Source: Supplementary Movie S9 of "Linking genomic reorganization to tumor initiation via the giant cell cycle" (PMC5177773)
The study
The authors treat human ovarian cancer cell lines with a single dose of paclitaxel, a drug that disables the mitotic spindle, let the surviving cells recover in regular medium, and follow individual cells by time-lapse imaging to learn how they cycle and what becomes of them.

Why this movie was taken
It is one of a set tracking cell cycle phase in Hey ovarian cancer cells labelled with FUCCI, here after paclitaxel (500 nM, overnight). Red is a fluorescent protein fused to Cdt1 and green is one fused to geminin. Red nuclei mean G1; yellow, G1 to S transition; green, S, G2 or early M; colourless, late M to early G1. Fluorescence is overlaid on a grey transmitted-light image in a single panel. Recording began on recovery day 1. Frames are 30 min apart, for 77.5 h in total; no clock is printed. Scale bar 20 µm.

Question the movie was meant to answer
How do the cell cycle phase, nucleus and size of a paclitaxel-treated cell change over time, and does the cell divide?

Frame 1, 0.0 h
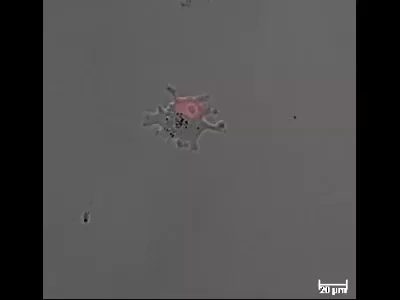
This lone Hey ovarian cancer cell survived overnight paclitaxel and is starting its first recorded day of recovery in G1, since its nucleus carries the Cdt1 reporter with no evident geminin signal. The two reporters follow opposing ubiquitin ligases: SCF-Skp2 destroys the Cdt1 probe once S phase begins, while APC/C destroys the geminin probe from late mitosis through G1. Normally each cycle copies the DNA once, and a microtubule spindle then splits it between two daughters. Paclitaxel stabilises microtubules and cripples that spindle. In other cells, this holds mitosis at the checkpoint until the cell dies, divides abnormally or slips back to G1 undivided with doubled DNA. This cell may have slipped, but its history precedes the recording and FUCCI reports phase, not ploidy.

The nucleus is about 20 µm long and sits off-centre, with a ring-like structure inside that is probably the rim of a large nucleolus. Dark granules cluster beside it, perhaps lysosomes or lipid droplets gathered near the centrosome. The cell is attached and spans roughly 60 µm including its short, blunt arms, so it is not rounded for mitosis. The test is whether it re-enters S phase, and whether growth then ends in division.

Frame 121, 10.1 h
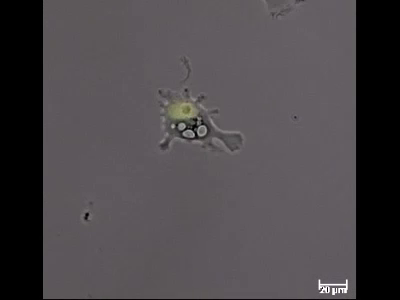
The cell is leaving G1 and committing to a new round of DNA replication, so paclitaxel has not left it permanently arrested. Its nucleus kept the Cdt1 reporter alone for about five hours, then gained geminin reporter between roughly 7 and 10 h, so both now overlap, with geminin gaining. That overlap marks the G1-to-S transition: APC/C-Cdh1 has probably been shut off by rising Cdk2 and Emi1, sparing geminin, before SCF-Skp2 has cleared all the Cdt1 probe. The nucleus is still about 20 µm long, and the round body inside it excludes the reporters, which supports its being a nucleolus.

Meanwhile the cytoplasm vacuolates. Small vesicles among the perinuclear granules give way to several clear vacuoles, the largest 7–8 µm across by 8–10 h. They could be swollen endolysosomes or fused macropinosomes, reflecting drug stress or membrane turnover; no marker here distinguishes these. The cell stays attached, repeatedly remodelling its arms, and has not divided.

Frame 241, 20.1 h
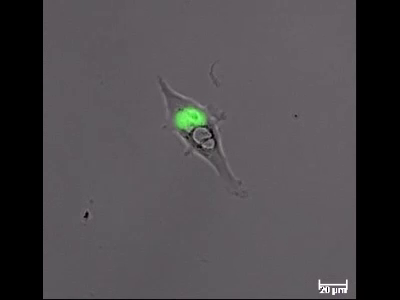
The cell is passing from the G1-to-S transition into S phase or G2. The Cdt1 reporter leaves slowly: it halves by about 15–16 h and is down to about a quarter by 20 h, as expected if SCF-Skp2 removes it during replication, while the geminin reporter keeps accumulating because APC/C-Cdh1 stays off. The long overlap suggests a slow S-phase entry, perhaps from drug damage. Rising geminin does not measure DNA content, and FUCCI cannot separate S from G2. The nucleus has broadened modestly, its outline covering about a fifth more area than at 10 h, consistent with replication but also with a change in flattening. It remains intact in an attached cell, so mitosis has not begun.

The several vacuoles give way to two by 15 h, probably by fusion, and these swell to roughly 17 µm long before shrinking by 20 h. That reversal argues against steadily worsening vacuolation; they may be losing fluid or membrane. Meanwhile the cell stretches into a two-ended spindle over 100 µm long, showing that its adhesion and cytoskeleton still work.

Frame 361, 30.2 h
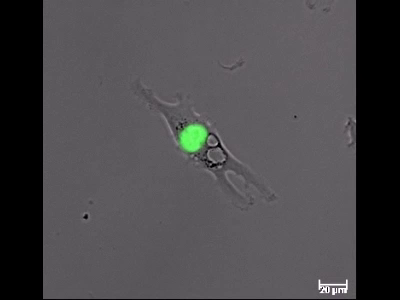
The cell remains in S phase or G2, with no sign of division. Its geminin reporter stays strong and the last Cdt1 reporter fades out by about 26–28 h, so APC/C has probably stayed off while SCF-Skp2 finished removing Cdt1. Completing mitosis would have destroyed geminin, and the cell remains attached with a single intact nucleus. About 20 h have passed since the two reporters overlapped at 10 h, so replication may be slow or a G2 checkpoint may be delaying mitosis; neither is resolved here. The nucleus changes from oval to nearly round by widening at constant length, from about 21 by 14 to 21 by 18 µm, so its outline gains about a fifth in area. That fits growth after replication, though flattening and geminin saturating the display could add to it. Saturation also probably explains why the nucleolar shadow fades.

Vacuoles increase from two to about four by 23.5–27 h, then return to two large ones with small vesicles, favouring continuing membrane exchange. At one end, a gap opens in the thin lamella by 26.8 h and lengthens until two arms flank it. Uneven pulling by actomyosin probably tears or thins the sheet, while the cell repeatedly stretches and shortens.

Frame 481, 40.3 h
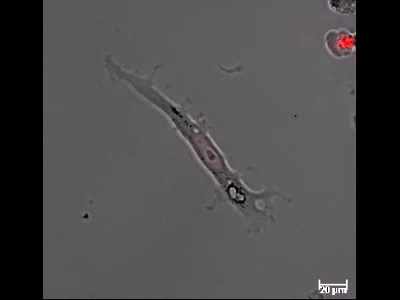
The cell has returned to a G1-like state without visibly dividing, probably by skipping mitosis. Its nuclear geminin is undiminished at 31.7 h, falls steadily to about half by 33.2 h and is almost gone by 34.2 h, while faint Cdt1 signal returns and persists. Geminin declines inside one nucleus in an attached cell, and none spreads into the cytoplasm. An untreated cell of this line instead disperses geminin through the whole cell, stays rounded for about two hours and loses the reporter within 15 min. A mitosis of that kind would span several frames here, so mitotic slippage is unlikely; APC/C-Cdh1 probably reactivated from G2. In other cells, DNA damage does this through p53 and p21 [PMC4744251], and etoposide-treated epithelial cells switch FUCCI phase without envelope breakdown and become tetraploid [PMC3277280]. If replication finished, this cell now carries doubled DNA, which FUCCI cannot show.

The nucleolus reappears as geminin falls, supporting the idea that saturation had hidden it. A thin crease crosses the nucleus around 33 h, then disappears. The cell stretches from about 135 to 165 µm, and its nucleus lengthens to roughly 30 by 15 µm, probably squeezed as the cell body narrows. The large vacuoles give way to smaller ones on both sides of the nucleus.

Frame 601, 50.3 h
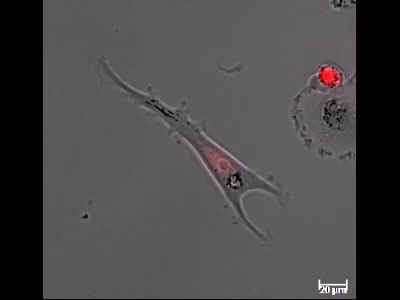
The cell is settling into a prolonged second G1-like phase, about 15 h after geminin disappeared and still undivided. Its single nucleus gradually brightens with the Cdt1 reporter and shows no geminin, as expected if APC/C-Cdh1 stays active and SCF-Skp2 stays low. This persistence strengthens the case for a true phase reset, but cannot tell mitosis skipping from brief slippage or a long G1 from permanent arrest.

From about 45 h, one end holds two arms around a deepening concave edge, probably actomyosin tension spanning two adhesion sites. The cell reaches roughly 175 µm, and its nucleus widens into a wedge where the body flares, suggesting outside forces shape it. Beside it, the large vacuoles break up into small vesicles by 47 h, while granules farther away line up along the opposite arm, perhaps on microtubules.

A very large, flat neighbour crawls in with a broad ruffling lamella, accompanied by a small, rounded, strongly Cdt1-positive cell that blebbed earlier. The small cell may be dying; its origin is not shown.

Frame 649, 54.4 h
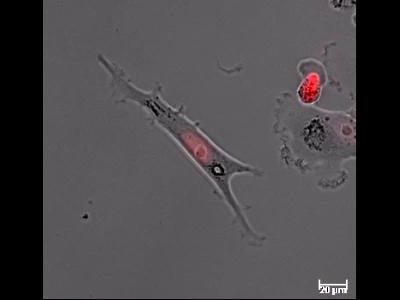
The cell stays in its second G1-like phase, now about 19 h after geminin disappeared, with one intact Cdt1-positive nucleus and no sign of replication or division. This longer hold shows APC/C-Cdh1 is probably still active, but cannot separate slow G1 from permanent arrest.

Mechanical force moves the nucleus rather than growing it. It shuttles about 15–20 µm along the cell and back, and its wedge becomes an oval again. In the last 40 min, the forked-end arm nearest the neighbour shortens by about 20 µm while the nucleus slides toward the opposite, still anchored end. That arm's adhesion probably weakened, letting actomyosin tension pull the body back. Beside the nucleus, granules draw into a ring around one clear vacuole.

The large neighbour's own nucleus now appears, weakly Cdt1-positive, so it is also G1-like. The small rounded cell repeatedly pushes out large clear blebs, with Cdt1-labelled contents bulging toward them. Its retained signal and lack of fragmentation weaken my earlier suggestion of death; amoeboid-like blebbing is also possible.

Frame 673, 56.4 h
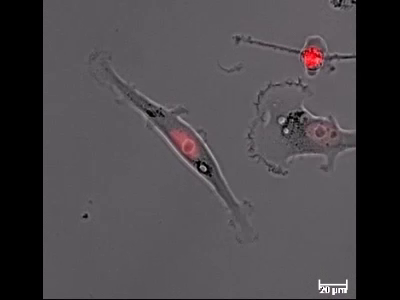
The cell holds its second G1-like phase, about 21 h after geminin vanished, with one Cdt1-positive nucleus and no division. What changes is adhesion: the arm nearest the neighbour is still extended at 55.0 h but pulled in by 55.4 h, leaving a bulge that smooths away. Such an abrupt collapse supports my idea that this adhesion released under actomyosin tension. The cell is now a two-ended spindle about 170 µm long, with small lamellae at both ends. No contact with the neighbour is visible before release.

The neighbour, still weakly Cdt1-positive, migrates toward it: the lamella and nucleus each advance nearly 20 µm while the rear narrows into a tail. Clear vacuoles enlarge among its granules, so vacuolation is not peculiar to the tracked cell.

The small Cdt1-bright cell shifts its blebs from one side to the other and moves about 20 µm, so it remains active. A thin process lengthens past it, apparently running behind it, so it probably belongs to a cell out of view.

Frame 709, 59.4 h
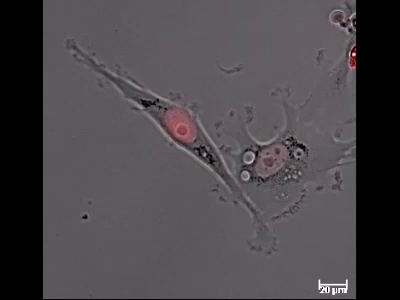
The tracked cell still holds its second G1-like phase, about 24 h after geminin vanished, with one Cdt1-positive nucleus and no division. It stretches at both ends, from about 180 to 210 µm, as the far lamella narrows into a thin arm. The nucleus shifts about 15 µm toward that arm and broadens from roughly 15 to 20 µm while its length barely changes. It has probably relaxed and flattened, although growth is possible. The adjacent vacuole shrinks to tiny vesicles.

The neighbour's lamella reaches the cell's near arm by about 57.9 h, without making that arm retract. The neighbour's nucleus advances about 40 µm, still Cdt1-positive, while its single broad front splits around a deepening concave edge and new lamellae spread sideways. The gap began before contact, so local loss of adhesion under tension probably started it; contact inhibition may add to the loss of polarity. Its vacuoles enlarge to nearly 10 µm.

The thin process withdraws by 57.9 h, and the small blebbing cell moves to the edge of view, its fate unresolved.

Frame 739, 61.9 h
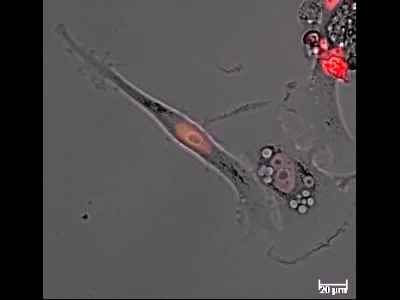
The tracked cell is starting a second S-phase entry without a visible division since the first, so its long G1-like phase was not a permanent arrest. Its single nucleus, still carrying the Cdt1 reporter, shows a hint of geminin signal at 61.5 h and clear overlap of both by 61.9 h, about 27 h after geminin vanished. APC/C-Cdh1 is probably switching off again. If the first replication finished, another would be endoreplication and raise ploidy further, but FUCCI cannot confirm this. The nucleus also narrows and lengthens as the body thins, supporting reshaping rather than growth.

The neighbour stays weakly Cdt1-positive while its lamella refills the concave gaps by 61.9 h with a ruffling front that reaches the tracked cell's flank, so its adhesion loss was reversible. One large vacuole becomes a cluster around 61.5 h, probably by fission, while others enlarge.

The small Cdt1-bright cell now looks like part of a larger granular mass moving in; whether this is a multinucleate cell or a dying clump is unclear.

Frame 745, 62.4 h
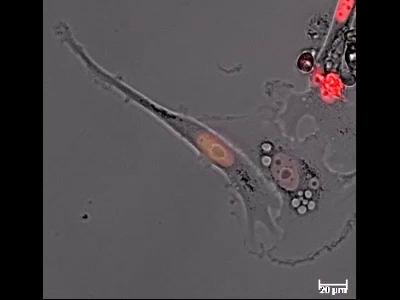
The tracked cell is moving further through its second G1-to-S transition. Its single nucleus still holds the Cdt1 reporter, but geminin has gained on it, so the signal seen at 61.9 h has lasted and strengthened. This suggests APC/C-Cdh1 remains off while SCF-Skp2 has yet to clear the Cdt1 probe; replication itself is not shown.

The cell also shifts its body toward the neighbour. Its nucleus moves nearly 20 µm that way and spreads from about 27 by 13 to 30 by 15 µm. Its Cdt1 signal dims per unit area but not in total, so the nucleus has probably flattened as the body around it widened. The near end spreads into a forked lamella, and the far arm thins but stays attached. New adhesions at the near end probably let actomyosin pull the nucleus forward.

The neighbour, still weakly Cdt1-positive, goes from about four vacuoles to two on one side of its nucleus, by fusion or emptying, while its other cluster persists. An elongated, Cdt1-bright nucleus in a slender process now appears beside the granular mass, so my multinucleate-cell-or-dying-clump choice was too narrow: several cells, at least one attached, may be involved.

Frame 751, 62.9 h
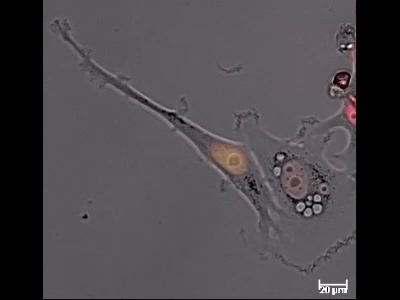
The tracked cell is progressing through its second G1-to-S transition: geminin reporter gains further on the persisting Cdt1 reporter in its single nucleus. The continued rise makes a brief fluctuation unlikely and suggests APC/C-Cdh1 remains off while SCF-Skp2 has not yet cleared the Cdt1 probe, so replication is still not demonstrated.

The nucleus advances another 10–12 µm toward the near end and becomes shorter and broader where the body flares, probably reshaped by the cytoskeleton. The forked near lamella narrows meanwhile, so my idea of new adhesions pulling the nucleus needs qualifying: existing anchorage or contraction behind the nucleus could also move it. The far arm stays attached.

The neighbour, still weakly Cdt1-positive, shifts its nucleus and vacuoles together by about 8 µm. Its upper lamella reforms a concave edge between ruffling protrusions, again suggesting tension between adhesions. The Cdt1-bright group retreats nearly 30 µm with its rounded companion, probably carried by an attached, migrating cell.

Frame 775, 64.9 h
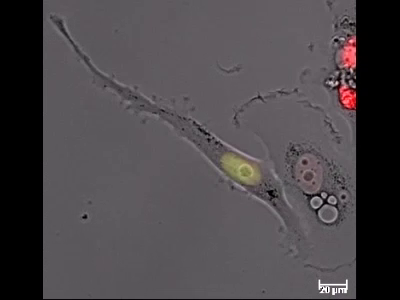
The tracked cell is still within its second G1-to-S transition. Geminin has about doubled since 62.9 h and now equals the Cdt1 reporter in its single nucleus, so APC/C-Cdh1 probably stays off. The total Cdt1 signal has not fallen since 61.9 h, so SCF-Skp2 is not yet visibly removing the probe. Clear overlap has lasted only about 3 h, and without a visible division, though FUCCI still cannot show whether ploidy will rise. The nucleus moves another 10–12 µm toward the near end at similar size while the far tip stays anchored. The near fork's gap closes by 64.9 h.

The neighbour remains weakly Cdt1-positive as its ruffling protrusions join across the concave edge by 64.6 h, then bow outward, so actin-driven spreading now outpaces tension. Two vacuoles below its nucleus touch at 63.6 h and become one by 63.9 h, directly supporting fusion; swelling probably helps it reach about 14 µm. The pair on the other side shrinks away, indicating emptying.

Two Cdt1-bright bodies flank the returning granular mass; whether they share a cell is unclear.

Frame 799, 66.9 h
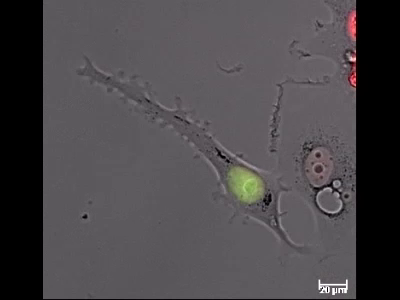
The tracked cell is probably moving from its second G1-to-S transition into S phase, still without a visible division. Geminin now clearly exceeds the Cdt1 reporter, but only because geminin has risen: Cdt1 keeps about three quarters of its peak density, and its total is unchanged since 61.9 h. SCF-Skp2 is therefore not yet visibly degrading the probe. Its single nucleus becomes shorter and broader, from about 30 by 16 to 25 by 19 µm at nearly constant area, as expected if it relaxes while the body shortens.

The long-anchored far tip holds until 65.6 h, then retracts nearly 40 µm, mostly after 65.9 h. The arm thickens while the nucleus advances about 12 µm, as expected when rear adhesions release under actomyosin tension.

The neighbour, still weakly Cdt1-positive, abruptly loses its lamella's leading lobe between 65.9 and 66.6 h, so spreading no longer outpaces tension. A gap opens along the two cells' flanks, crossed by fine strands at 66.6 h; partial de-adhesion or contact repulsion could explain this. Two vacuoles share a gourd-shaped outline at 65.6 h and one smooth oval by 65.9 h, again showing fusion.

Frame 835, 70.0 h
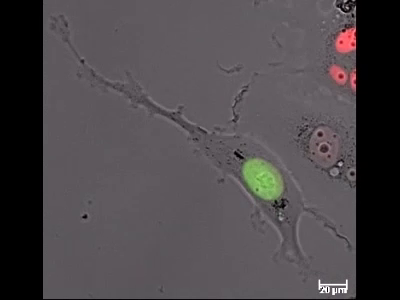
The tracked cell is probably in its second S phase or G2, as geminin keeps strengthening in its single nucleus. Unlike in the first cycle, the Cdt1 reporter is not cleared: about half its peak density remains at 70 h, and most of the dimming comes from the nucleus spreading, because the total hardly changes. APC/C-Cdh1 therefore looks off while SCF-Skp2 acts weakly, or new probe keeps pace. An untreated cell of this line also carries both reporters until it divides, so this does not exclude S or G2. The nucleus is about 33 by 21 µm, against at most 21 by 18 µm in the first S/G2, with no visible division between. That supports endoreplication, although flattening contributes.

The far arm reverses its retraction, regrowing about 35 µm, mostly between 68.4 and 68.9 h. The near end and flank also spread, closing the gap with the neighbour, whose ruffling front advances too. Contact repulsion, if any, was therefore temporary.

The neighbour, still weakly Cdt1-positive, shrinks its largest vacuole from about 19 to 6 µm over three hours; gradual fluid or membrane loss fits better than rupture.

Smooth, unequal Cdt1-bright nuclei with visible nucleoli return in broad cytoplasm, favouring a multinucleate cell over a dying clump, though cell borders remain unresolved.

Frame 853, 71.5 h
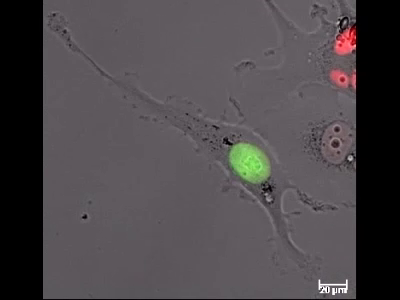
The tracked cell probably remains in S phase or G2, about 5 h after geminin became dominant, with one intact nucleus and no mitotic rounding. Geminin keeps strengthening, while the Cdt1 reporter persists across the whole nucleus at about half its peak density and shows most clearly along one edge, so its removal has stalled rather than finished.

The cell shifts its contents back toward the far arm. Its nucleus moves about 15 µm that way, over half of it by 70.5 h, at almost constant size. The arm's base spreads into a thin, granule-filled lamella, and the near end lengthens into a taper. Both ends hold, so cortical flow or contraction probably repositions the nucleus between adhesions.

The neighbour, weakly Cdt1-positive, backs off: its nucleus withdraws 8–10 µm and its lower ruffling edge nearly 30 µm, mainly between 70.7 and 71.0 h, reopening a gap. Its upper ruffle still reaches the tracked cell, so this resembles local adhesion loss more than general repulsion. A curved edge now borders the Cdt1-bright nuclei, but does not settle whether they share one cell.

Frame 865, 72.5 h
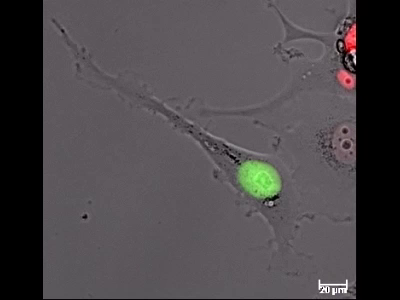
The tracked cell probably remains in S phase or G2, about 6 h after geminin became dominant, with one intact nucleus and no mitotic rounding. The Cdt1 reporter holds steady at about half its peak density throughout the nucleus while geminin still rises, so residual probe is real and SCF-Skp2 is not clearing it as it did in the first cycle.

The cell shifts its body back toward the near end. Its nucleus moves about 14 µm at almost constant size, mostly after 72.0 h, and presses the granules and small vacuole ahead of it into a tight cap. Behind it the body narrows and granules line up. The near taper broadens into a lamella and its concave flank fills, while the far tip holds. New near-end adhesions plus contraction behind the nucleus probably drive this shuttling.

The neighbour, still weakly Cdt1-positive, withdraws its nucleus about 7 µm. Between the cells, retracting lamellae leave deep arcs and a thin band ending near the tracked cell's flank; whether the band belongs to the neighbour or the Cdt1-bright cell is unclear.

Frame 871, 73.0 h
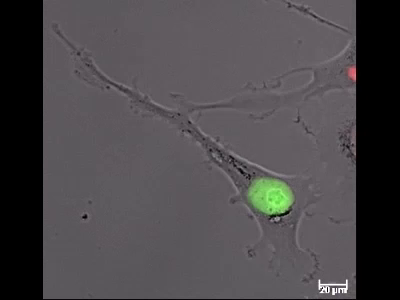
The tracked cell remains in S phase or G2, about 6.5 h after geminin became strongly dominant. Geminin stays confined to one intact nucleus, and a nucleolar outline persists in the spread cell, so it has neither divided nor visibly begun mitosis.

The nucleus advances another 14 µm or so toward the near end at almost constant size, with the granule cap and small vacuoles travelling ahead of it. There the lamella spreads into a ruffling fan with concave sides, while the far arm thins and its tip slips only about 4 µm. This fits my idea of near-end protrusion and adhesion pulling the body forward against a mostly anchored rear.

The neighbour keeps withdrawing: its perinuclear granules move back about 14 µm and its nucleus almost leaves view, widening the gap. The thin band broadens, puts out side ruffles and appears to reach the tracked cell's flank. Its continuity with cytoplasm around the Cdt1-bright nucleus favours that cell as its owner. Possible contact triggers no visible retraction yet.

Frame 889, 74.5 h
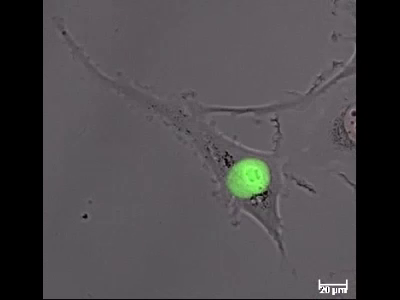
The tracked cell remains in S phase or G2, about 8 h after geminin became strongly dominant. Geminin fills one intact nucleus with a visible nucleolus, and the cell is still spread, so mitosis has not visibly begun.

Its polarity reverses again. The near-end fan narrows by 73.5 h and collapses into a pointed tail by 74.5 h, while the nucleus moves steadily about 20 µm back toward the far arm and becomes rounder at similar size. The far tip largely holds as the arm's base spreads. Loss of near-end adhesion probably lets contraction pull the body back, so that protrusion did not set a lasting direction.

The neighbour, still weakly Cdt1-positive, reverses its withdrawal: its ruffling lamella reaches the tracked cell's flank by 73.5 h and its nucleus returns to view. Contact coincides with the fan's narrowing, so contact inhibition is possible but unproven. The Cdt1-bright nucleus leaves view as its cell's band thins to a taut strand, its tip still at the flank, suggesting persistent anchorage.

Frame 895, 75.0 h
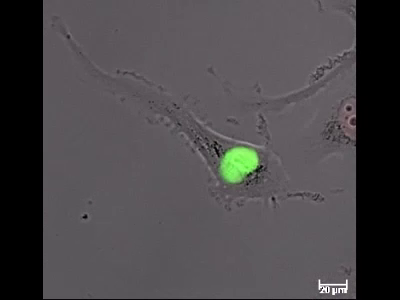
The tracked cell remains in S phase or G2, about 8.5 h after geminin became dominant. Both reporters stay confined to one intact nucleus in a spread cell, so no mitosis or division has begun visibly. The nucleus loses over a tenth of its outline area, narrowing from about 28 by 25 to 28 by 21 µm. Cdt1 and geminin brighten together per unit area while their totals hardly change, so it has probably become thicker and less flattened; this does not show more DNA. A crease now crosses the nucleus toward the perinuclear granules, where its edge is slightly indented, so the same compression may be folding it. The display is now nearly saturated, which may hide the nucleolus.

The pointed near-end tail releases and retracts nearly 40 µm, leaving a blunt, ruffled edge, while the nucleus moves another 11 µm or so toward the anchored far arm. This supports adhesion loss followed by contraction.

The neighbour, still weakly Cdt1-positive, advances its nucleus about 4 µm, and its lamella stays pressed against the flank, so contact may help turn the cell but remains unproven. The other cell's taut strand no longer reaches the flank: its end loosens into a faint, broader sheet, so the anchorage I called persistent was temporary.

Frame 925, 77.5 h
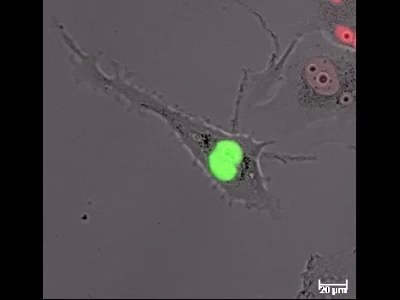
The tracked cell ends the recording in S phase or G2, undivided after 77.5 h and about 10.5 h after geminin became dominant. Two geminin-positive phases separated by a long G1-like phase, with no visible division, favour endoreplication, though ploidy was not measured and a later mitosis remains possible. Residual Cdt1 reporter persists to the end at somewhat under half its peak density.

The crease seen at 75.0 h smooths out, leaving an almost even oval by 76.5 h and 77.1 h; then the nucleus becomes two-lobed by 77.5 h, with a notch over 2 µm deep against the perinuclear granules. Folding that comes and goes beside the granules probably reflects cytoskeletal pressure. The lobes stay joined and strongly geminin-positive in a spread, uncleaved cell, so this is not evidence of mitosis; budding cannot be excluded.

The near-end lamella respreads by 75.4 h, then gives way by 76.7 h to concave edges between spikes, as tension pulls between remaining adhesions. The neighbour, still weakly Cdt1-positive, moves its nucleus nearly 40 µm, mostly alongside the cell. A thin process again reaches the flank, and Cdt1-bright nuclei return beyond the neighbour.

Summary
Hey cells normally alternate one round of replication with one mitosis. SCF-Skp2 destroys the Cdt1 reporter in S phase, and APC/C destroys the geminin reporter from late mitosis through G1. This paclitaxel survivor kept the phase oscillator turning without visible division. It began in G1, gained geminin at about 7–10 h and lost Cdt1 slowly, to a quarter by 20 h and to nothing by about 27 h. Geminin stayed full until 31.7 h, then fell steadily to almost nothing by 34.2 h inside one intact nucleus, probably because APC/C-Cdh1 reactivated from G2. A G1-like phase of about 27 h followed. Geminin returned at about 61.5 h, exceeded Cdt1 by about 67 h and persisted to 77.5 h, but this time Cdt1 was not cleared. The nucleus became two-lobed at the end.

Meanwhile the cell lengthened from about 60 to over 200 µm. Its nucleus shuttled as lamellae spread and adhesions released, probably under actomyosin tension. Vacuoles swelled and shrank. A large, weakly Cdt1-positive neighbour repeatedly touched it without lasting effect on its polarity.

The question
The cell runs through G1, S/G2, a second G1-like phase and a second geminin-positive phase, probably S/G2, without dividing during the recording. The 0.0, 50.3, 62.4 and 77.5 h frames show the phases, and those from 31.7 to 34.2 h show the undivided reset. The nucleus grows from about 21 by 13 µm, through at most 21 by 18 µm in the first S/G2, to about 33 by 21 µm in the second, about 2.5 times its starting area, and ends bilobed. The cell becomes much longer and covers more area.

The movie answers phase and division clearly within its 77.5 h, except that lingering Cdt1 makes the second S-phase entry less sharp. It answers size only partly, because spreading and flattening confound volume. It favours endoreplication without measuring DNA, and later division remains possible.

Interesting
1. The cell loses geminin over about 2.5 h without rounding or releasing it into the cytoplasm. An untreated cell of this line stays rounded for about two hours and drops geminin within 15 min, so a similar mitosis would have been seen. Hey cells have wild-type p53 [PMC7212590], so p21-driven APC/C-Cdh1 activation is plausible. I am confident that it skipped mitosis, but unsure of the cause. Histone and lamin markers, p21 or Cdh1 depletion and DNA measurement would test this.

2. The second cycle keeps its Cdt1 reporter: the total barely changes from 61.9 to 72.5 h, while the first cycle removed it. Its level before S phase was also higher. Weak SCF-Skp2 activity or continued probe synthesis could explain this; an untreated cell also kept Cdt1 until mitosis, so it need not be abnormal. EdU labelling would show whether DNA is being replicated.

3. The geminin-positive nucleus creases at 75.0 h, smooths, then folds into two joined lobes at 77.5 h. This could be reversible indentation by the cytoskeleton, or the start of budding or fragmentation. The reversal favours indentation, with low confidence. Longer lamin and tubulin imaging, with brief microtubule or myosin inhibition, would separate them.

4. Vacuoles fuse, swell and empty reversibly in both cells; the neighbour's reach about 19 µm. Disturbed endolysosomal or macropinocytic turnover is possible, perhaps from paclitaxel. I am confident of the dynamics, but not of their identity or cause. LAMP1 and dextran labelling, PIKfyve manipulation and untreated controls would test this.

